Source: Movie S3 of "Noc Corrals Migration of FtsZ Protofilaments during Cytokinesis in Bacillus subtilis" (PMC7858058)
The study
The authors grow B. subtilis in a microfluidic device whose narrow channels trap cells, and use time-lapse fluorescence microscopy to follow the cell division protein FtsZ and the chromosome in cells with and without Noc, a DNA- and membrane-binding protein thought to take part in nucleoid occlusion.

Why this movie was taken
It is the wild-type (Noc-containing) reference for imaging FtsZ together with the chromosome. Strain DK5712 carries HBsu-mCherry, a nucleoid-binding protein that marks the chromosome (false colored purple, appearing magenta), and mNeongreen-FtsZ (false colored green), made in addition to untagged FtsZ. The strain also lacks epsH, to prevent biofilm formation in the device. The cell outline is not labelled. Four horizontal rows of cells are visible in the frame. Growth is in LB medium at 37°C at steady state. 100 frames, one every 2 min, over about 200 min. No clock or scale bar is printed.

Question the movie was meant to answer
Where is FtsZ relative to the nucleoids in wild-type cells, and how do both change over time as cells grow?

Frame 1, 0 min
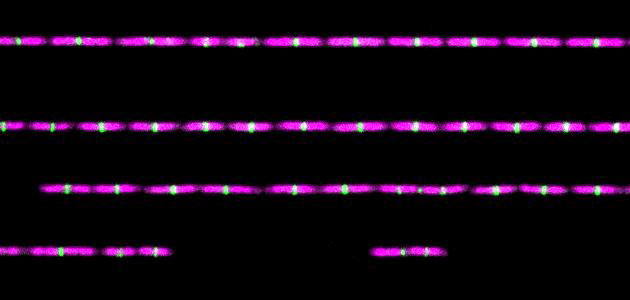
These are chains of *B. subtilis* confined in narrow channels, growing fast in LB and coupling cell division to chromosome replication and segregation. FtsZ, a tubulin-like GTPase, is known to form treadmilling filaments that condense into a midcell ring and recruit the septal wall-synthesis machinery. The Min system inhibits division near poles, while Noc, bound to DNA and membrane, is thought to discourage division over the nucleoid. HBsu-mCherry reports the chromosome and mNeongreen-FtsZ the ring, so this Noc-containing strain can show whether FtsZ waits for DNA to clear.

At the start, most chromosome masses carry a single compact FtsZ band across their middle. HBsu signal continues up to many bands and often overlaps them, so FtsZ has evidently assembled before the sister nucleoids are widely separated, although blur could hide a narrow gap. The wider DNA-poor gaps between masses mostly lack FtsZ; they are probably completed division sites, with the new poles on either side, but the unlabelled envelope leaves this unproven. Neighbouring cells are at different stages: in the third row, a small FtsZ dot lies between two nucleoids that already carry their own FtsZ signals, probably a constricting old ring overlapping in time with assembly for the next division.

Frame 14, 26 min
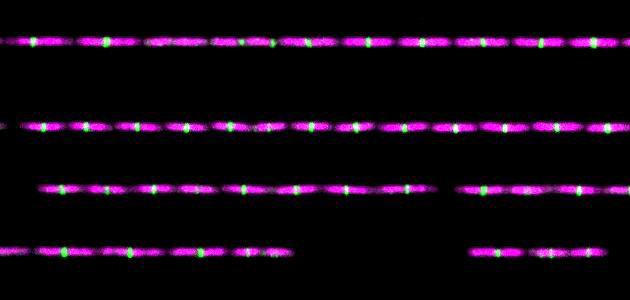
The chain has passed through most of one cell cycle, most clearly in the third row's end cell, which barely moves. There FtsZ holds a single midcell ring for about 18 min while the nucleoid beneath it lengthens. By 22 min the ring has shrunk to a dot between two separating DNA masses, while weak FtsZ already appears over each sister. By 26 min the dot is gone and each sister has its own central band. This supports the earlier reading: the old ring constricts while the next ones form, probably by reuse of released FtsZ subunits.

In the fourth row, new FtsZ starts faint and spread out over fresh sister nucleoids at 8 min and is compact by 12 min, consistent with filaments condensing. Ring assembly thus precedes visible DNA separation, even with Noc present. Another fourth-row pair shows that ring loss ends in division: the dot between its sisters disappears by 4 min, and by 14 min one sister has slid away as a free cell. The gap opening in the third row is probably also a completed division site where sisters pulled apart.

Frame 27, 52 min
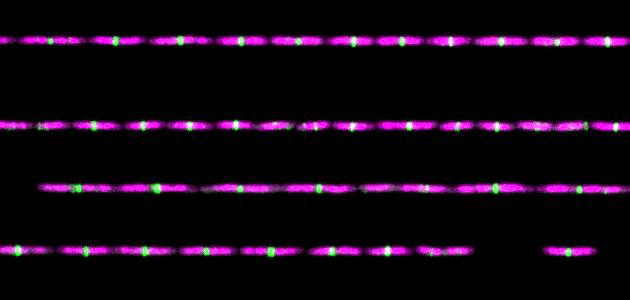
The third-row end cell completes most of a growth cycle but keeps one midcell ring throughout, longer than the roughly 18 min followed before. Its nucleoid nearly doubles in length and becomes bilobed under that ring, again placing FtsZ assembly before visible sister separation. The fifth cell along goes further: its ring shrinks to a dot by 44 min and is gone by 48 min, while weak FtsZ spreads over both sisters. This repeats the handover, probably reflecting subunit recycling. Neighbours' differing timing suggests each cell runs its own cycle. The third-row gap closes by 30 min, fitting already separated cells pushed together by growth.

In the fourth row, detached cells slide along the channel. One seems to have smeared FtsZ beside its nucleoid at 40 min, and another at its edge at 44 min, but the moving cells were probably displaced between exposures of the two markers. Once the first cell rests, at 44 min, it carries one compact band over its DNA. These are therefore not good cases of misplaced FtsZ; the sliding itself shows that the cells had already separated.

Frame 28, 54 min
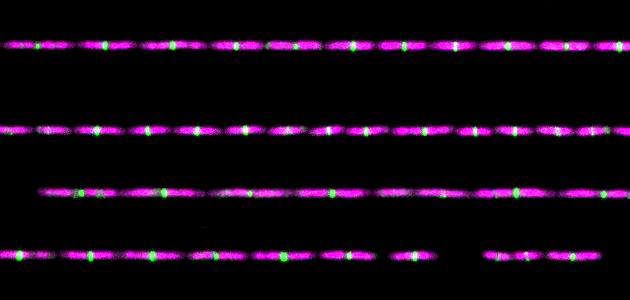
FtsZ is mostly gathering into new rings over this interval, and it does so within a single 2 min step. In the second row, the broad, weak FtsZ over a young nucleoid tightens into a crisp band, and its neighbour two cells along gathers patchy signal toward midcell. Both sites still lie over DNA, consistent with treadmilling filaments bundling at midcell before the sisters part. In the third row, a cell keeps its full old ring while very faint FtsZ appears over one sister, whose nucleoid is already indented there. If real, the next ring's assembly can begin before the old ring visibly shrinks.

The third-row rings spread apart by about 4%, implying a mass doubling of roughly 33 min, though one interval is a rough estimate.

In the fourth row, the bilobed cell beside the gap probably slid across to its neighbour, so it must already have been detached. Its diffuse FtsZ is now two bands, one per lobe.

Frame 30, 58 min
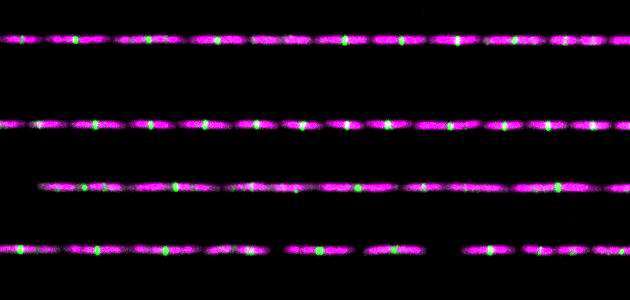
The system is now mostly handing FtsZ from finishing division sites to the next ones, at several places at once. In the first row, two small constricted rings fade and disappear within 2 to 4 min, and weak FtsZ is left over the sister nucleoids. The third cell of the third row also loses its dot, while faint signal gathers over one sister and a small off-axis spot appears on the other, possibly a partial ring. Subunits released by disassembly probably feed this assembly, although bulk FtsZ cannot be traced here.

Sisters need not assemble in step: in the next third-row pair, one forms a band while the other stays faint. Two diffuse second-row sites condense over unsplit nucleoids by 58 min.

The early FtsZ beside the full third-row ring persists, strengthening the case that assembly starts before constriction. Rings there spread almost uniformly by about 9%, supporting the 33 min doubling estimate. Fourth-row gaps shift between cells, as expected if these cells are already detached.

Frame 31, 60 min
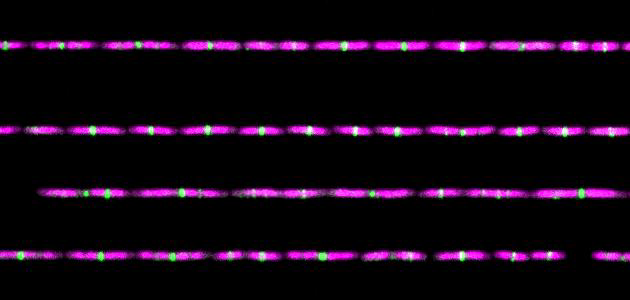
The cells continue the FtsZ handover, and the third row shows that the two sisters need not load together. In its end cell, the right sister builds a strong band in 2 min while the shrunken old dot persists and the left sister remains almost empty. Recycled subunits may feed this, but assembly clearly begins before the old ring is gone. The fourth cell's ring contracts to a dot between separating DNA lobes. The third cell's off-axis spot has given way to a band at its sister's middle, supporting the partial-ring reading. The slower sister in the next pair now carries two close bands over unsplit DNA, probably filaments not yet coalesced.

The full ring further along remains, as does the early FtsZ beside it. Rings spread about 4%, again implying a doubling near 32 min.

In the fourth row, one midcell ring dissolves as FtsZ appears over its sisters. The gap passes a cell and the adjoining pair, confirming that they are detached from their outer neighbours.

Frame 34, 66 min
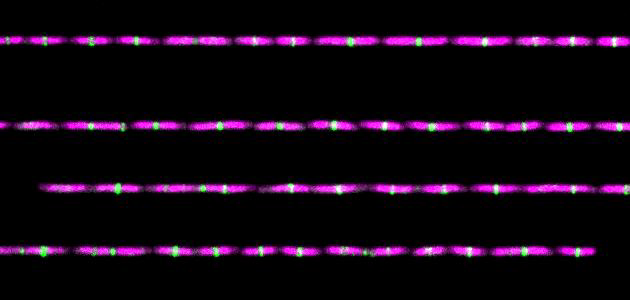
The third-row cells move further through the FtsZ handover, and the best-followed case shows the overlap directly. Beside the full old ring near the far end, the faint early FtsZ sharpens into a clear band over one sister nucleoid by 64 min, roughly doubling since 54 min while the old ring loses only about 6% of its signal through 62 min. Assembly there therefore cannot have required that ring's collapse, and free FtsZ probably supplied it.

The second cell's ring contracts to a dot as one sister gains a strong band and the other stays faint. The fourth cell's dot disappears and both sisters carry bands. The end sister, however, remains nearly empty even after its old dot is gone, so release of old subunits does not trigger immediate assembly.

The slower sister's scattered FtsZ resolves into one band, off-centre on unsplit DNA, so coalescence is not simply at the nucleoid's middle. In the fourth row, one broad ring resolves into two adjacent FtsZ foci at 64 to 66 min as the sisters separate, perhaps two closely spaced rings. Spreading of about 13% in 6 min again implies a 33 min doubling.

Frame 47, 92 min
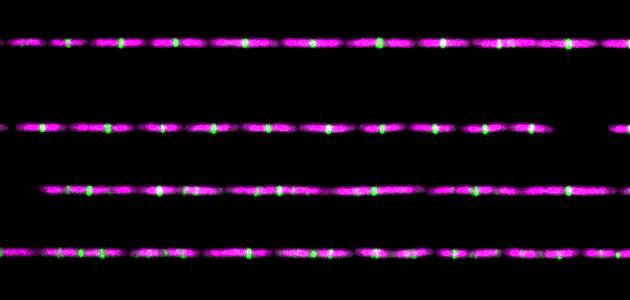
The third-row cells spend this interval mostly in the long single-ring phase, then begin another FtsZ handover. The end sister, almost empty at 66 min, gains its band by 70 min, so its lag was brief. The fourth cell's ring persists throughout while its nucleoid roughly doubles in length beneath it, so rings can last most of a cycle. The second cell's fainter daughter takes longer: its FtsZ is patchy or split into two or three bands from 70 to 84 min before one ring dominates by 92 min, so early assemblies can compete for many minutes.

The second cell's midcell ring is strong at 84 min, weaker at 88 and gone by 92. One sister then carries a sharp band while the other has only patches, repeating unequal loading. The end cell's outer sister gains faint FtsZ beside a full ring, again showing overlap. Spreading still implies a doubling of about 32 min.

In the fourth row, the double focus seen at 66 min leaves weak FtsZ in a short DNA-poor segment until 80 min, when a gap opens beside it; by 82 min it is gone. This was probably a minicell that was carried away, or polar FtsZ that dispersed.

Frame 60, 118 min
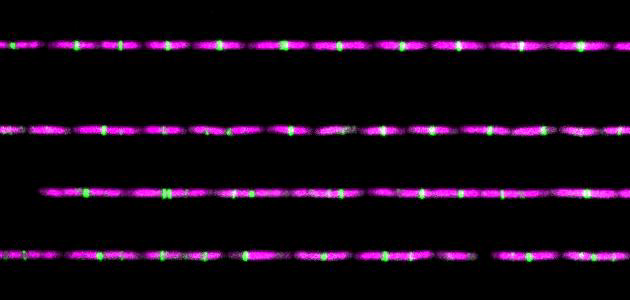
The cells complete another FtsZ handover. In the third row's end cell, the outer sister's early band sharpens while the old ring shrinks to a dot. By 104 min both sisters carry bands beside that dot, and by 110 min it is gone. FtsZ still assembles over unsplit DNA, so Noc is not keeping it off the nucleoid here.

Ring condensation remains uneven. The inner sister's ring resolves into a close pair by 114 min, probably separate rings or turns of a short helix. The slower sister from the previous division gathers its patches by 100 min, carries two bands from 104 to 114 min, then keeps mainly one. Its partner holds one ring throughout, which constricts by 118 min as one daughter nucleoid gains a band. Spreading still implies a 32 min doubling.

First-row cells pass through handover around 100 to 110 min and nearly all regain single rings by 114 min, perhaps reflecting close kinship. In the second row, some FtsZ lies at nucleoid edges in DNA-poor space, possibly off-centre assembly near a pole.

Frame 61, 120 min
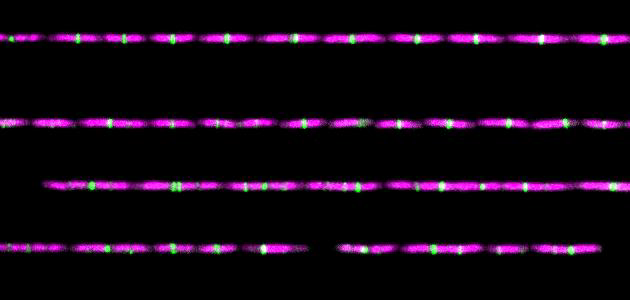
FtsZ is condensing quickly in the second row while most of the other cells keep their rings. Near its far end, diffuse FtsZ over an unsplit nucleoid tightens into a thin midcell band within 2 min, and a patch several cells back sharpens in the same way, consistent with treadmilling filaments bundling over DNA. Between two sisters in that row, the small dot disappears while one sister gains a band and the other has only faint signal, so unequal loading is not confined to the third row.

In the third row, the paired bands in the second cell persist, so they have not coalesced. The third cell's constricted dot also remains, but its slower daughter now carries faint FtsZ. Rings spread by about 4%, consistent with a doubling of 33 to 35 min.

The second-row FtsZ at nucleoid edges stays in place, which argues against transient patches there.

In the fourth row, several cells slide together, closing one gap and opening others, so their outer ends were already detached.

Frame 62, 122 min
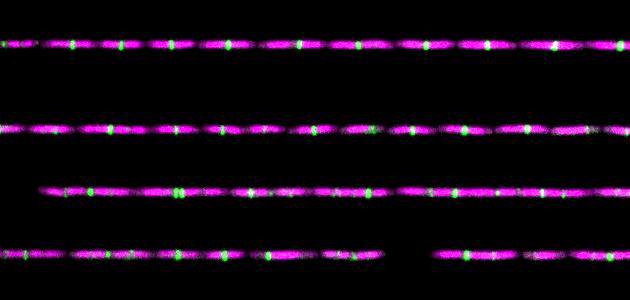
The cells keep most established rings while FtsZ starts to load at the next division sites. In the third row's end cell, faint FtsZ gathers over the outer sister nucleoid beside a still-full ring, again assembling over DNA before that ring visibly constricts. The third cell's old dot nearly vanishes, yet its slower daughter carries only weak signal, consistent with the earlier lag between disassembly and reloading. The end cell's neighbour keeps its close pair of bands. Rings spread by about 4–5%, implying a 32 min doubling.

In the second row, a thin patch becomes a compact band over an unsplit nucleoid, probably by filament bundling. Near the far end, however, compact FtsZ at a nucleoid's edge turns weak and diffuse, so the stability noted at 120 min does not hold for every edge site. Such assemblies may be unstable without productive ring formation.

In the fourth row, a cell appears to cross the gap to its neighbour, so its outer ends were already detached.

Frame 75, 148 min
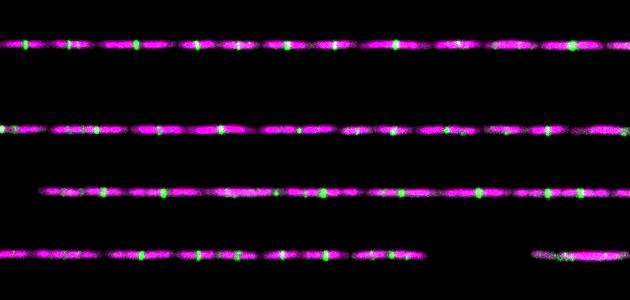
The cells run through another round of division, and the first row does so nearly in step again. Its old rings shrink around 136 to 140 min and most sisters carry new bands by 144 to 148 min, roughly 34 min after the last round. That matches the spreading of third-row rings, which implies a 33 min doubling.

In the third row, the end cell's ring falls to a dot by 126 min while its outer sister already has a strong band. That band's own handover follows only about 18 to 20 min later, so division need not wait for a full mass doubling. The close pair lasts to 142 min, and its two bands move apart about as fast as the cell elongates, as expected for two rings anchored at separate sites. One shrinks to a dot and fades at 142 to 144 min, the other by 148 min, so both probably constricted.

Two cells lack a midcell ring while growing. One in the fourth row has FtsZ near both ends of a long unsplit nucleoid until about 132 to 136 min, then only patches in the DNA-poor ends. A second-row cell keeps FtsZ at its nucleoid's edge. Chromosome damage or stalled segregation might explain both, with Noc possibly contributing.

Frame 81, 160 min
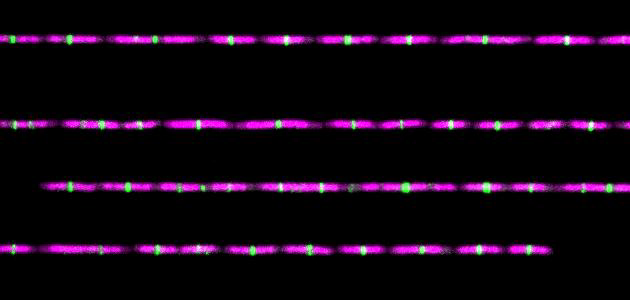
The cells pass through another FtsZ handover, and a third-row cell near the middle shows how fast it can be. One sister carries FtsZ by 150 min while the old ring persists; that ring has nearly gone by 154 min, and the second sister's patch becomes a band by 160 min. The third cell's ring shrinks to a dot as faint FtsZ gathers over both sisters. The end sister's weak FtsZ tightens into a band, again over undivided DNA. Ring spreading implies a doubling of about 33 min.

The dot left by the former close pair disperses by 152 min, but diffuse FtsZ remains in that DNA-poor gap through 160 min, keeping its strength within a short segment. Perhaps both rings divided there and trapped FtsZ in a minicell. FtsZ is known to linger briefly at new poles until Min disassembles it (PMC7078482), so polar FtsZ is an alternative. The long nucleoid beside it develops two separated bands from patchy signal, so its division site is unresolved.

In the fourth row, the cell with diffuse FtsZ leaves view by 150 min. Another cell keeps elongating with only a faint, off-centre band.

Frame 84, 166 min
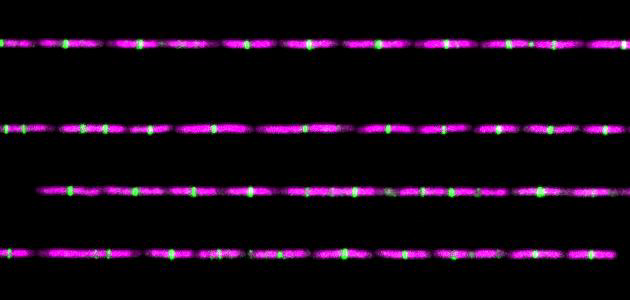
The cells are again handing FtsZ to new division sites, and one third-row pair shows that the first sister to receive FtsZ need not be the first to form a ring. At 160 min its outer sister already carried faint FtsZ beside a full ring. As that ring shrinks, the initially empty inner sister gains a clear band by 164 min, while the outer sister's signal stays weak. Local filament bundling probably sets the pace, as well as subunit supply. The third cell's dot disappears by 162 min, with bands on both sisters.

The long third-row nucleoid now favours one site: its inner band fades and the outer persists. FtsZ also remains in the neighbouring DNA-poor gap. In the second row, diffuse FtsZ becomes a compact band over unsplit DNA within 4 min.

Two first-row cells complete most of a handover now, so that row's synchrony is only partial. Ring spreading implies a doubling of about 33 min. The long fourth-row cell still has only weak, off-centre FtsZ.

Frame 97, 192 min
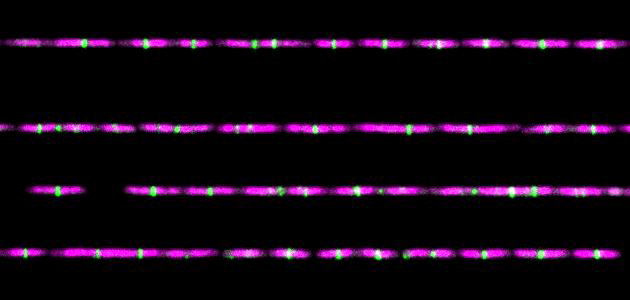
The cells complete another round of division, and previously unresolved sites now prove productive. The long third-row nucleoid regains its inner band by 170 min, so my 166 min reading that it favoured one site was premature. Its outer ring shrinks to a dot by 180 min and its inner ring by 192 min, while the nucleoid between them gains two bands. Delayed division probably left two competent sites, used in sequence.

The FtsZ-filled gap beside it turns out to be a growing compartment. HBsu signal there nearly doubles and the segment lengthens by about half from 168 to 192 min while FtsZ stays diffuse. DNA may have been trapped in or moved into it, so a DNA-free minicell is less likely.

The fourth cell's inner sister loads FtsZ by 184 min beside the full ring, which is a dot by 192 min while the other sister stays faint. In the fourth row, the long cell gains two bands; the outer becomes a dot at 188 min and DNA separates there, so an off-centre ring probably rescued division.

The inner of the third row's two end sisters vanishes between 184 and 186 min. It leaves a cell-wide gap while its single-file neighbours barely shift, so it probably lysed. First-row handovers cluster around 174–188 min, one doubling after the last.

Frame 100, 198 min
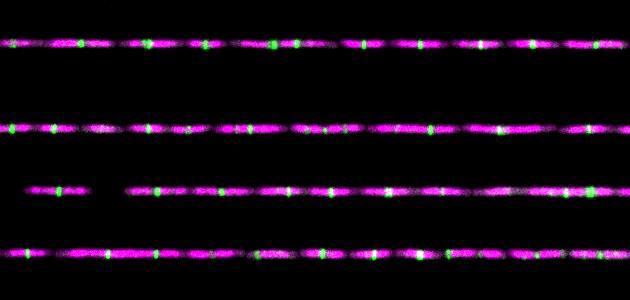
The cells finish several FtsZ handovers in this last interval. In the third row, the fourth cell's old dot is gone by 194 min, and its lagging sister gains a thin band by 196 min. Just before it, FtsZ between separated sisters disperses while the inner one gains its band. The former long nucleoid's dot breaks into diffuse FtsZ in the DNA-poor gap and almost vanishes by 198 min. The sister on one side still lacks a clear band, so disassembly again does not ensure immediate reloading.

In the second row, a close pair resolves into one band, while a midcell ring shrinks as both sisters load FtsZ. Another young nucleoid gains a sharp band at 196 min that is weak again by 198, so early condensation is probably reversible.

Spreading implies a 32–33 min doubling. The end cell beside the gap keeps growing, so whatever removed its sister has not visibly harmed it. Throughout, wild-type FtsZ mostly assembles over undivided DNA.

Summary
These *B. subtilis* cells keep growing and dividing by repeatedly moving FtsZ from finishing division sites to the next ones. FtsZ gathers as weak, patchy signal over a young nucleoid and tightens into a band within minutes, as expected if treadmilling filaments condense (PMC8079713). The band usually persists while the nucleoid lengthens and becomes bilobed beneath it. It then shrinks to a dot between separating sisters and disappears, while FtsZ loads over each sister (third row, 18–26, 58–66 and 98–110 min). New assembly often starts beside a full old ring (54–64 min), so it does not need that ring's collapse, although released subunits probably contribute later. Sisters often load unequally. Third-row ring spreading implies a steady doubling time of about 32–34 min, and first-row handovers cluster near 105, 140 and 180 min. Division is inferred from ring loss and DNA separation, because the envelope is unlabelled; one fourth-row sister slides free within about 10 min of ring loss. A few cells assemble FtsZ off-centre or in paired rings, and one end sister in the third row disappears at 184–186 min, probably by lysis.

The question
FtsZ mostly assembles near the middle of a nucleoid that has not visibly divided, and it stays there as the sisters separate. HBsu under faint new bands is about 90% of that beside them, falling to roughly 70% under strong bands. It becomes a dot in the DNA-poor gap only late, during probable constriction; part of that stage may be FtsZ left at new poles, as seen in related wild-type cells (PMC7078482). Noc therefore does not keep FtsZ off the nucleoid until segregation is complete. The movie answers the wild-type question clearly at this resolution, but blur could hide narrow DNA gaps or local clearing under the ring. What Noc contributes cannot be read from this movie, which has no cells without Noc. In the companion *noc*-mutant movie, faint bands also lie over DNA (about 86%), so new assembly there looks similar in this crude comparison.

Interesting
1. Old and new rings overlap, and sisters load unequally (54–66, 122 and 160–166 min). Free FtsZ may suffice to start assembly, with local bundling setting the pace. I am confident of the overlap but not of its cause. Photoconverting FtsZ in old rings, or varying its level, would test recycling.

2. Paired rings leave small compartments. A third-row pair lasts from about 108 to 142 min, and its two bands shrink one after the other. Diffuse FtsZ then stays in the gap until it nears the edge of view at 192 min, while the segment lengthens and its HBsu signal more than doubles. A shorter fourth-row case (64–80 min) ends with the segment vanishing. Two rings that both divide could trap FtsZ in a small cell, later containing DNA in the third row. I am sure of the signals but unsure of septa and DNA content. Membrane and DNA dyes would test this.

3. Off-centre FtsZ beside long nucleoids (second row, 118–148 min; fourth row, 126–148 min). Another long fourth-row cell with weak, off-centre FtsZ later gains bands, and DNA separates at one by 192 min. Stalled segregation or DNA damage might be responsible; this is speculative. Sliding fourth-row cells can mimic such displacement, so only resting cells should be counted. A damage reporter, origin and terminus labels, and a *noc* deletion would test it.

